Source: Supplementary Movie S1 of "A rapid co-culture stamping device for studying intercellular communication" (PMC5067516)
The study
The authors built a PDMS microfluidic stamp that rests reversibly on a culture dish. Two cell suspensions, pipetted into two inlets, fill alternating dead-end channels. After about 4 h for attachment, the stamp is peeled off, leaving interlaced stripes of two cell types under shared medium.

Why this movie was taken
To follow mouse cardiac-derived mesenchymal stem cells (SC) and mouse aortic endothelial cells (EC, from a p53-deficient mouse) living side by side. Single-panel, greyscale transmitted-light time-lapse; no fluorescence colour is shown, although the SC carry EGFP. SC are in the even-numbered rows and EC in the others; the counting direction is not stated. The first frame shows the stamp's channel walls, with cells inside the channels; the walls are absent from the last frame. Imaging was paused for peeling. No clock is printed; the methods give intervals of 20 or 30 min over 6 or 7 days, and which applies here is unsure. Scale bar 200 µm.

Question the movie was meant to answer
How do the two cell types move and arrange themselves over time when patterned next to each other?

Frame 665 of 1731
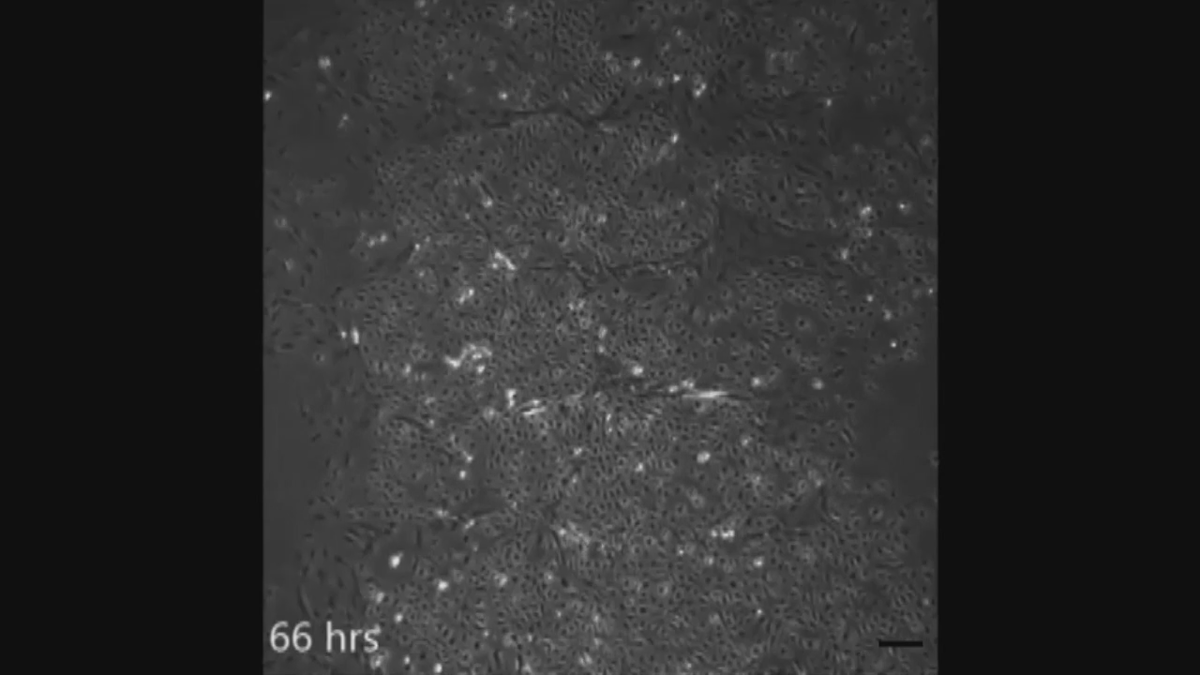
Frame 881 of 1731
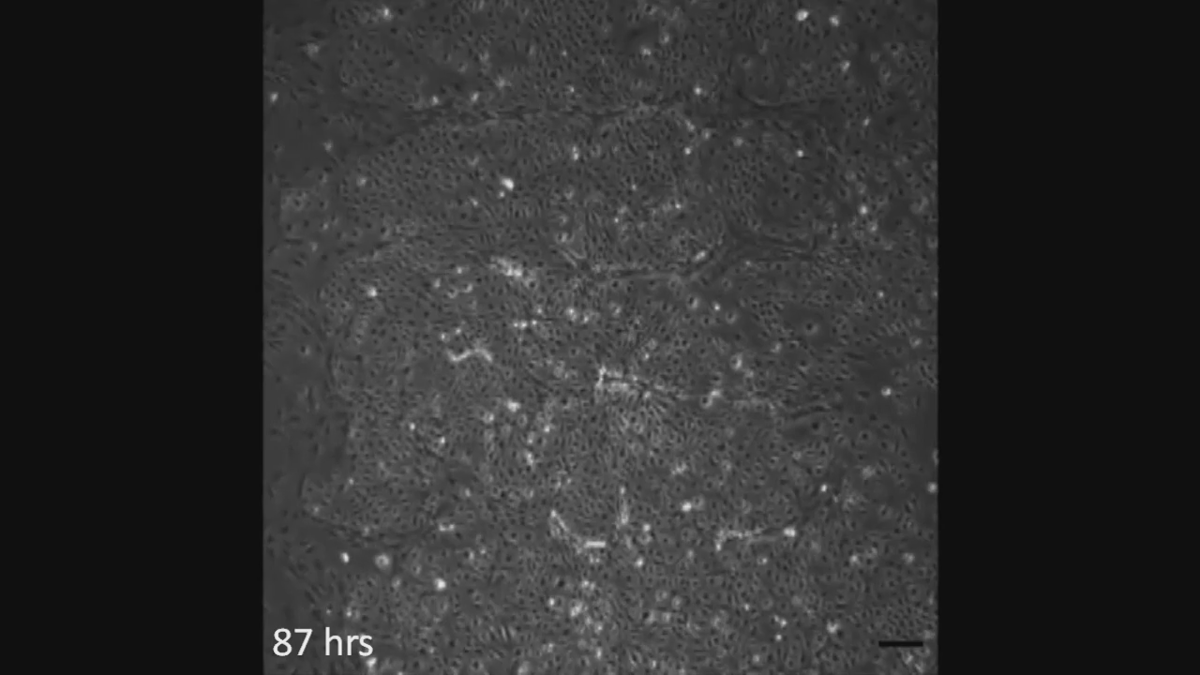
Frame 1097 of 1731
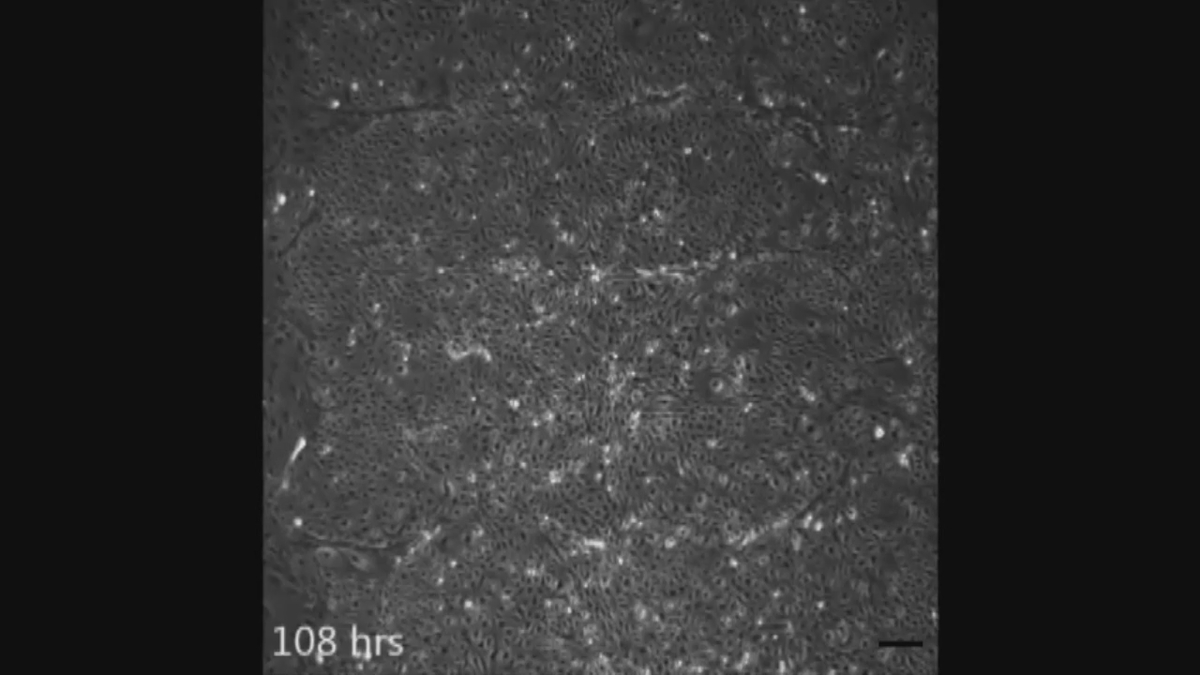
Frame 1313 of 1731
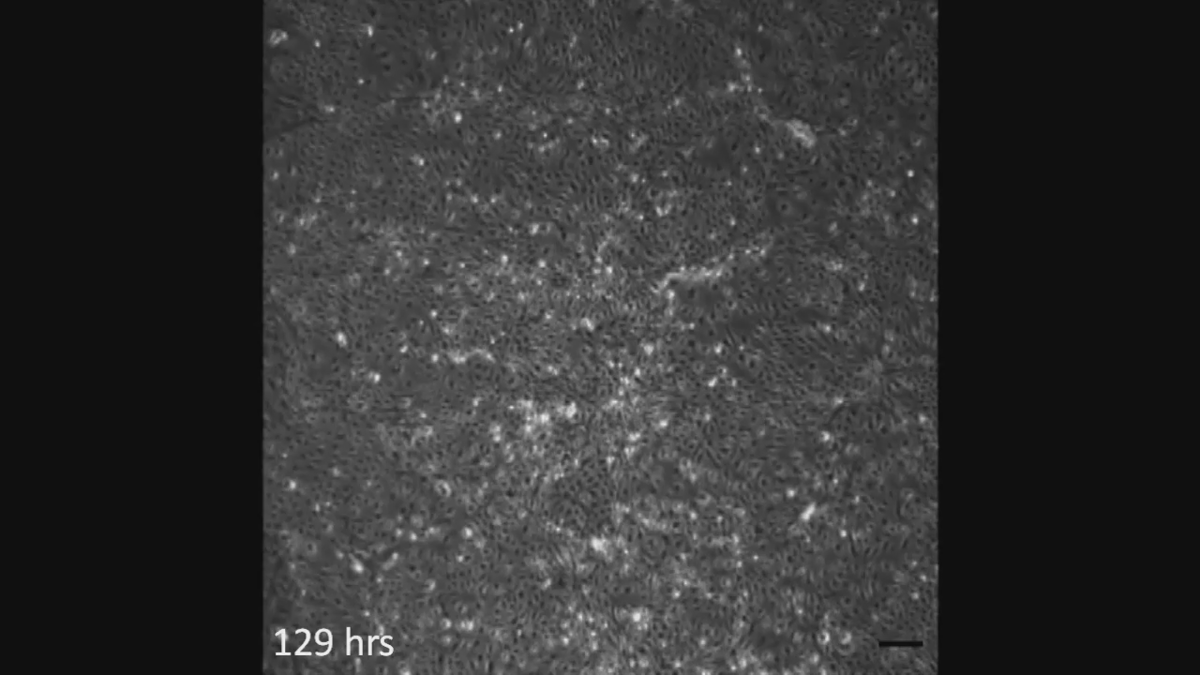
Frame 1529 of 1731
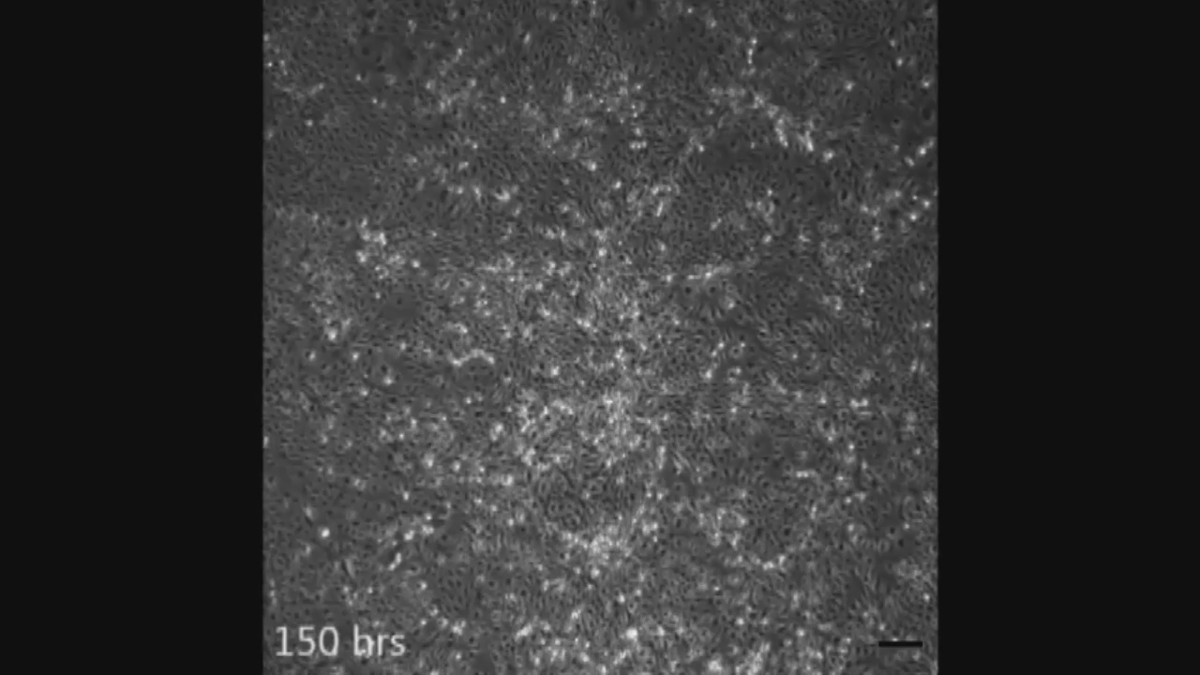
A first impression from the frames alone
SC cords tend to fail on the left and last longest on the right, where the SC dead ends were. Seen: the central cord loses its left part by about 75-78 h while crowded segments remain right of centre. The second cord loses its left part after 108 h, and its right part becomes a thick tilted ridge at 117-132 h. The uppermost row ends as a compact cluster at its right end (about 126-138 h). The lowest row is brightest on its right around 111 h. SC looked crowded near their right-hand dead ends in frame 1. EC clumps after peeling lie largely in the left half of several EC rows, toward their own dead ends. Inference: filling dead-end channels from opposite sides may create opposed density gradients, so cord lifetime would be set by the local SC-to-EC ratio. Exception: the short lower-left cord forms late, on the left.

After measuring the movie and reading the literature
Uneven seeding does not predict which strands survive
Stem cells were seeded more thickly, and endothelial cells more thinly, at the right of the stripes, but stem-cell strands lasted longer on the right in only two of four stripes (one of four by the strictest late test), and in the one independent movie the last stem-cell patches were on the left.

The stamp fills two cell types from opposite sides, so stem-cell (SC) stripes end blindly on the right and endothelial (EC) stripes on the left. The first reader proposed that SC cords therefore fail on the left and last on the right.

The tests that claim needs came out mostly against it. Right-longer survival appears in 2 of 4 rows of Movie S1, and in 1 of 4 when tilted fibres are allowed for and only the reader's late window is scored. The only independent movie, S2, has the same orientation but keeps its last SC territory on the left; persistence declines to the right in 3 of 3 rows. S3 is the S1 field again (template match r 0.83). An inlet swap or even seeding cannot be tested with the released movies.

The seeding half holds. In 4 of 4 SC rows of S1 the right quarter is most crowded before peeling. Just after, the right quarter has about 1.6 times the SC nuclei and 0.6 times the rounded EC of the left, pooled over rows, although most single rows are not significant alone. The authors report this distal excess for fibroblasts.

What is seen of the cords: the second row keeps a tilted ridge right of centre, and this is the one robust case, 0.193 against 0.058 late occupancy. The central cord loses its left by about 63-69 h, but its late bias vanishes with tilt-tolerant scoring, and one EC control band leans right as well. The uppermost row keeps both a left tail and a right cluster; the lowest forms a lasting cord only at its far left. In the reader's favour, the lowest row is often brightest on the right up to frame 1087.

The causal half is unsupported. Across 32 bins in S1, SC density, EC scarcity and their ratio do not predict occupancy; one of eight tests, EC scarcity against last cord frame, gave p 0.015 and would not survive correction. In S2, neither SC signal nor EC scarcity predicts persistence. Few cells per bin leave a weak effect possible. Shelter by the SC-only supply channels on the left is an alternative, suggested by position but untested.

I conclude that this is EC overgrowth as the paper reports, with patchy timing. Denser sheets displacing sparser ones is known from PMC9276766. What remains new is a one-field description, not a rule.

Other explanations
1) Local SC:EC ratio from dead-end filling sets cord lifetime (reader). For: gradients real in S1; 2 of 4 rows; nominal EC correlation. Against: bin tests in both movies, 2 of 4 S1 rows, S2 on the other side. 15%.

2) Geometry: SC-only supply channels on the left shelter left tails. For: left tails in 2 of 4 S1 rows; S2 survivors at 132 h lie at the left edge, partly beyond the EC dead ends. Against: averaged over frames 281-691, the zone x<80 in S2 beats the in-stripe mean in only 2 of 3 rows (0.75, 0.54, 0.55 against roughly 0.3, 0.4, 0.7). Seen in pattern, cause untested. 20%.

3) Scoring artefact from tilt, shading or late refractile cells. Tilt scoring removed the late central-row bias, and one EC control band also leans right, so this does explain part of the central-row result. Not the second row. 5% as the whole account.

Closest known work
PMC5067516 (opened): same movie and device; reports both the distal seeding excess and EC overgrowth of SC into filaments. Left over: the same-direction SC excess and EC deficit in this co-culture field, and the uneven break pattern, with no proven link.
PMC9276766 (opened): denser monolayers displace less dense ones, boundary speed tracking the density gradient. Same principle; differs in epithelial sheets, mainly same-type pairs, no thin mesenchymal strips.
PMC6589087 (not opened, search abstract only): heterotypic contact inhibition sorts epithelial and mesenchymal cells; no seeding gradient.
Eight searches gave no report of cord lifetime versus dead-end seeding.

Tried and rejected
Local SC, EC, ratio and x as predictors of cord survival in S1 and SC, EC and x in S2: seeding not predictive in either. Horizontal-only score as sufficient: repeated with a tilt-tolerant score, which removed the late central-row bias. Bright fraction as a cord measure: rejected, refractile cells rise everywhere late. S3 as a replicate: rejected, same field. EC5 band as a control: contaminated by the scale bar. Drift: shift near zero between frames 643 and 1400; estimates across the peel were unreliable.

